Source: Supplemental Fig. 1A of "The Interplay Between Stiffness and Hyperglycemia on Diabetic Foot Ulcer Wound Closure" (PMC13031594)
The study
The authors grow adult human dermal fibroblasts on fibronectin-coated PDMS of two stiffnesses (about 57 kPa for normal and 90 kPa for diabetic plantar skin), in normal (about 5.5 mM) or diabetic (11.1 mM) glucose, and film how they behave around a circular cell-free gap.

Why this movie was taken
It is one of four phase-contrast videos (A to D), apparently one per condition, used to measure wound area. By the order in the paper, A is probably normal stiffness with normal glucose, but no label confirms this. Cells were seeded around a 1 mm PDMS mask; lifting the mask leaves the gap, and imaging starts after about 2 h of equilibration. Single panel, 10x objective, no fluorescence shown. The white dashed line is presumably the wound edge, which the authors defined in ImageJ at 8 h intervals. The clock runs from 00:00 to 48:00 h; 7 frames, consistent with one every 8 h. Scale bar 500 µm.

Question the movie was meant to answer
How does the cell-free area change over 48 h in this condition, and at what rate?

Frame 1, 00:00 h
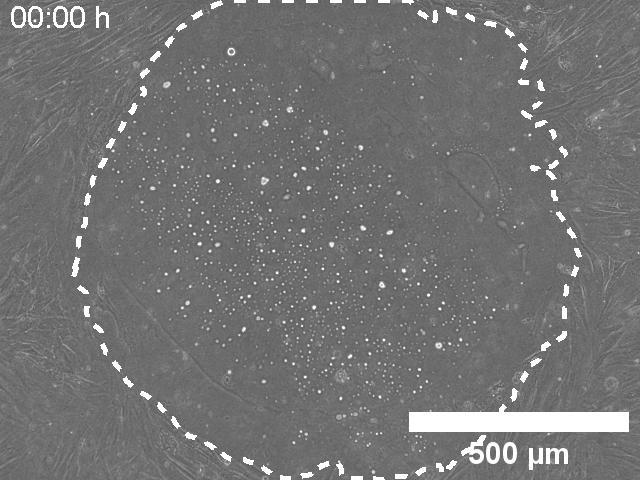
The system is a sheet of adult human dermal fibroblasts, the cells that repopulate a skin wound and lay down and pull on its matrix. They surround a bare disc of PDMS where a mask kept cells out, so the rim should hold few injured cells, unlike a scratch. In other work, fibroblasts freed on one side extend Rac-dependent lamellipodia [PMC3817791], grip fibronectin through integrins such as α5β1, and pull forward with actomyosin, mostly as loosely coupled individuals. Division behind the edge can also help over 48 h. Substrate stiffness acts through adhesions and contractility, while high glucose slowed fibroblast migration elsewhere, though at 25 mM [PMC3149607]. This movie supplies the closure rate for one condition, probably normal stiffness and glucose.

No closure is measurable yet: the gap is about 1.15 mm wide, slightly more than the mask, and it runs off the field above and below, so its full area is a little larger than the traced 0.98 mm². The fibroblasts are already spread and elongated, so they are well attached, but their order is patchy: parallel bundles at the upper left, shorter and less aligned cells at the lower left. Most of the rim is smooth, but one side is jagged, where a few cells probably lead or were unevenly seeded. The many small refractile specks inside are mostly too small to be spread fibroblasts; they are probably mask residue or droplets, so the gap still counts as essentially cell-free.

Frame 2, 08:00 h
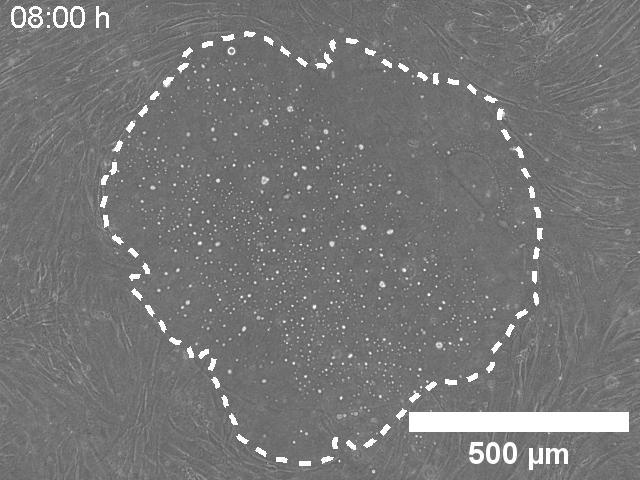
The fibroblasts have moved into the gap from most of its rim. By my trace measurement, the open area falls from about 0.98 to 0.68 mm², about 30% in 8 h, a slight underestimate because the starting gap ran off the field. The rim advanced about 90 µm on average, or 11 µm/h, plausible for crawling fibroblasts but slower than the 27 µm/h reported for dermal fibroblasts in an on-chip assay [PMC7529912]. Eight hours is short for a fibroblast cell cycle, so migration probably dominates, though divisions cannot be seen here.

Advance is uneven: three broad fronts, one along the upper right and one on either side of the lower lobe, gained roughly 120-170 µm, while the lobe's tip and the upper-left rim moved only about 20-40 µm. Such differences fit loosely coupled cells whose local alignment and density vary. Some cells lie along the rim and others point inward, but the frames do not show which orientation is faster. The initially jagged side is now smoother, so its notches have filled in rather than its few protruding cells pulling ahead. The specks stayed in place, supporting residue rather than migrating cells.

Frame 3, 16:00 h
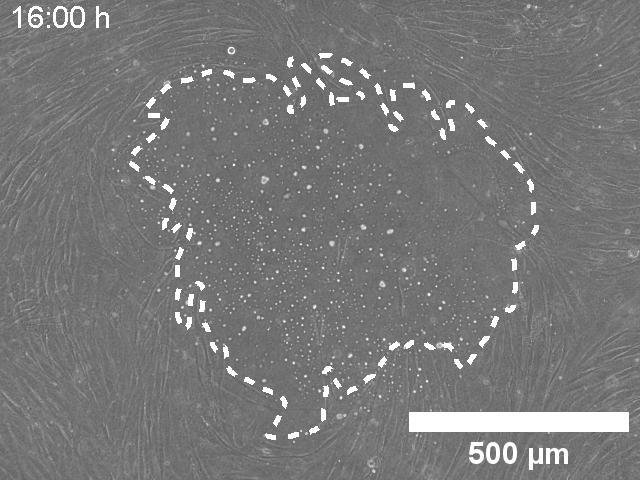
The fibroblasts keep invading, more slowly at the traced front, which now breaks up into individual cells. By my trace measurement the open area falls from about 0.68 to 0.49 mm², so the gap is about half closed, but the loss drops from about 0.037 to 0.024 mm²/h. The rim advanced roughly 65 µm on average (8 µm/h). The fast sectors have shifted: the left side and the right flank of the lower lobe gained up to about 150-160 µm, while part of the right rim barely moved and the upper-left corner, slow before, gained only about 10-55 µm.

Narrow spikes now project along the upper rim, as expected when spindle-shaped cells move inward with weak cell-cell adhesion. Newly occupied ground on the left holds sparse, elongated cells, pointing to spreading and migration more than local crowding; proliferation remains untested. Specks left behind the advancing front stayed put, further supporting residue.

Spindle-shaped fibroblasts, probably pioneers, have appeared about 110-250 µm ahead of the traced front, at places where no cell was visible at 8 h. The deepest lies about 370 µm inside the 8 h rim, so if it started at that rim it averaged about 45 µm/h, several times the front's pace. In a companion nuclear-tracking movie of the same study, single cells likewise run far ahead of the rim. The traced area is therefore no longer strictly cell-free.

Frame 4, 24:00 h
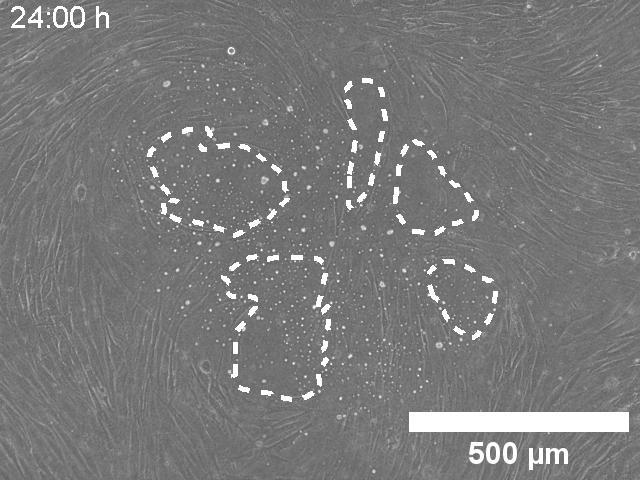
The fibroblasts now bridge the gap instead of only advancing from its rim, splitting the bare area into five islands. Long, thin cells form a roughly vertical stream through the centre, where faint streaks lay at 16 h, and other cells separate the left-hand islands. This supports reading those streaks as fibroblasts ahead of the front, though individual cells cannot be tracked across 8 h.

By my trace measurement, open area falls from about 0.49 to 0.16 mm², leaving the gap roughly 83% closed. The loss, about 0.04 mm²/h, is well above the previous interval's but close to the first interval's, which was itself slightly underestimated by the cropped gap. The rebound does not prove faster crawling: pioneers already inside the old outline stop counting as open area once the trace excludes their tracts. Bridges also create new edges, so a single rim speed no longer applies.

Cells curve along several island borders, probably guided by neighbours and available fibronectin. The bridges remain sparse, favouring migration, while division may contribute by 24 h but is not resolved.

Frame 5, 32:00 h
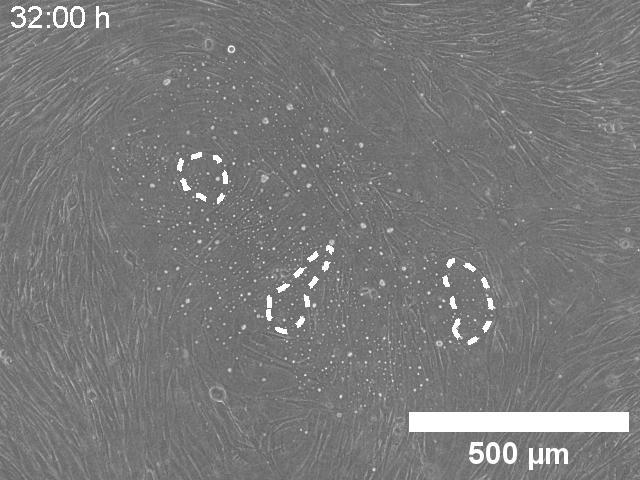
The fibroblasts have nearly closed the gap. They have filled both upper-right islands, leaving three small bare patches. By my trace measurement the open area falls from about 0.16 to 0.03 mm², or 97% closed. The loss is now only about 0.017 mm²/h, which need not mean slower cells, because much less free edge remains to advance.

Closure still differs by sector. The left island's inner border and the lower island's base each retreated roughly 140-150 µm, while the right island kept its outer border and shrank only modestly as cells narrowed it from the centre. Elongated cells now cross former open ground in oblique groups, and the lower patch's tapered neck parallels nearby cells. This suggests that cells invade along locally aligned tracks, probably steered by neighbours, and leave gaps between tracks.

The new cover remains sparser than the surrounding sheet, so bare-area closure precedes full density. A few rounded profiles about 25-40 µm across, absent from the same spots at 24 h, lie among the spindle-shaped cells, one with a thin tail. They could be cells rounding up to divide or dying; without nuclei I cannot tell, so division remains possible but unproven.

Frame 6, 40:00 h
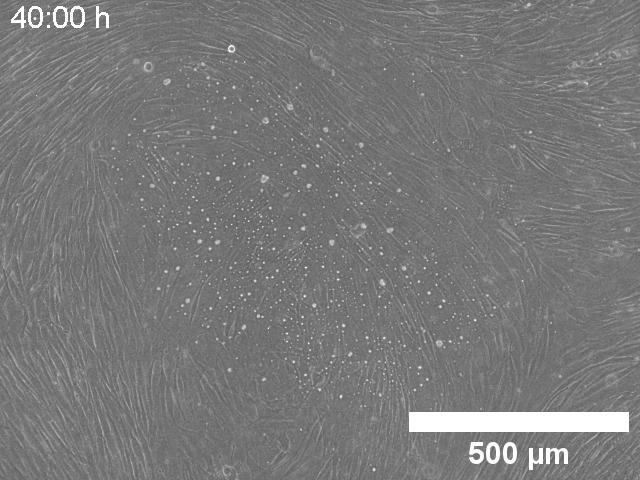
The fibroblasts have closed the gap by the authors' criterion: no edge is traced any more. Oblique cells now cross the right island's site and faint cells reach the lower one, but at the left island's site no cell is resolved and the surface still looks like bare PDMS. Either very thin, low-contrast cells cover it or a remnant of at most about 0.007 mm², under 1% of the start, persists. Open area therefore fell from about 0.03 mm² to near zero, an average of roughly 0.024-0.03 mm²/h from the start. The islands were only about 100 µm wide, so cells crawling inward from both sides at the earlier 8-11 µm/h would need about 5-6 h; no late acceleration is required.

The cover is now reorganizing as well as filling. Long parallel cells sweep obliquely across the centre and former upper-right islands, where cells were fewer and less aligned at 32 h, while order in the surrounding sheet has changed little since then. Crowding and contact guidance probably cause this order, as in other confluent fibroblast cultures. Migration, division or both could supply the added cells. The specks largely kept their places, so they did not prevent closure over most of the gap.

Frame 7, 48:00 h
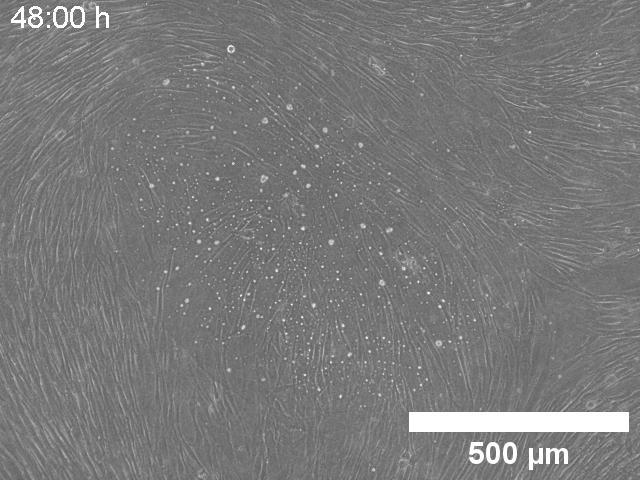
The fibroblasts keep the gap closed by the authors' trace and continue turning the new cover into an ordered sheet. No edge is traced and no hole has visibly reopened, so any contractile pulling has not torn the young cover. Elongated cells are now easier to see across the former gap, including the right and lower islands' sites, which confirms cover there. The left island's site is the exception: cells curve around it, but none is resolved inside, so a tiny bare remnant or very thin cells cannot be told apart.

Alignment is still rising in the former gap, most clearly on its right side, while the surrounding sheet, which became more ordered earlier, has levelled off. Cells arch across the upper former gap, and the oblique stream on its right side is denser, meeting the more horizontal bundles of the surrounding sheet at an angle. Crowded, spindle-shaped cells probably align with their neighbours, leaving mismatched zones where differently oriented domains meet. Migration and division could both add cells. A few granular patches have appeared or shifted, possibly dying cells or debris.

For the rate, closure was about half done at 16 h and complete or nearly so by 40 h. Averaging over 48 h (about 0.02 mm²/h) would include post-closure time and understate the speed.

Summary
Adult human dermal fibroblasts close a gap by crawling over the coated PDMS into free space, mostly as weakly coupled, spindle-shaped cells. At 0 h a patchily aligned sheet surrounds a nearly cell-free disc about 1.15 mm wide. The edge moves in unevenly, about 11 µm/h at first and then 8 µm/h. By 16 h about half the gap is covered, spikes of cells project from its upper rim, and single spindle-shaped cells lie up to about 250 µm ahead of the front. By 24 h thin cells bridge the center and split the bare area into five islands, so closure proceeds by scattered invasion as well as edge advance. Three small patches remain at 32 h and no traced edge at 40 h, though cells are never clearly resolved at the left patch's site. Through 48 h the new cover fills in and aligns, after the surrounding sheet has already become more ordered. Migration probably dominated early closure; a few rounded cells later could be dividing or dying. Integrins, Rac and actomyosin are known from other work to drive such crawling; none was measured here.

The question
The movie answers this clearly for area over time, but only partly for rate. By my trace measurements, open area is about 0.98, 0.68, 0.49, 0.16 and 0.03 mm² at 0, 8, 16, 24 and 32 h, then zero by the authors' trace at 40 and 48 h, with an uncertain remnant of under 1%. Loss is about 0.037, 0.024, 0.041 and 0.017 mm²/h over the four intervals to 32 h, averaging 0.034 over the first 24 h. The 0 h gap runs off the top and bottom of the field, so starting area and early loss are slightly underestimated. Eight-hour sampling limits timing, and the 24 h drop depends partly on tracing around pioneer cells. Companion panels differ (C has no traced gap by 40 h, B by 48 h, D still has two small ones), but these frames carry no condition labels and show one gap each, so they cannot establish effects of stiffness or glucose.

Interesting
1. Pioneer cells: single cells inside the gap at 16 h precede the central bridge at 24 h. The deepest lies about 370 µm inside the 8 h rim, implying about 45 µm/h if it started there. In a companion nuclear-tracking movie, one cell crosses about a third of the gap in 8 h, well ahead of the front. A motile minority may speed closure and distort area-based rates. Fairly sure they exist, less sure of their effect; test by labeling nuclei, imaging every 10-15 min, and tracking with and without a division blocker, checking that it spares motility.

2. Orientation domains: by 48 h cells arch over the upper former gap and meet horizontal bundles at an angle on the right. This resembles liquid-crystal-like order with possible defects, which could bias later matrix alignment and tension. Sure of the pattern, unsure of its consequences; test with orientation maps, traction microscopy and collagen or fibronectin staining.

3. Formerly masked surface: specks lie mainly in the former gap and stay put while cells cross it. The two speck-poor upper-right islands closed first, while the left, lower and right islands, with about three to five times more specks per area, persisted, so residue or patchy fibronectin might slow invasion. Against this, specks are denser toward the center, which closes last anyway, and in panel D a droplet-rich side is covered by 24 h while the cleaner side stays open. Low confidence; test with labeled fibronectin and by comparing cleaned and uncleaned gaps.

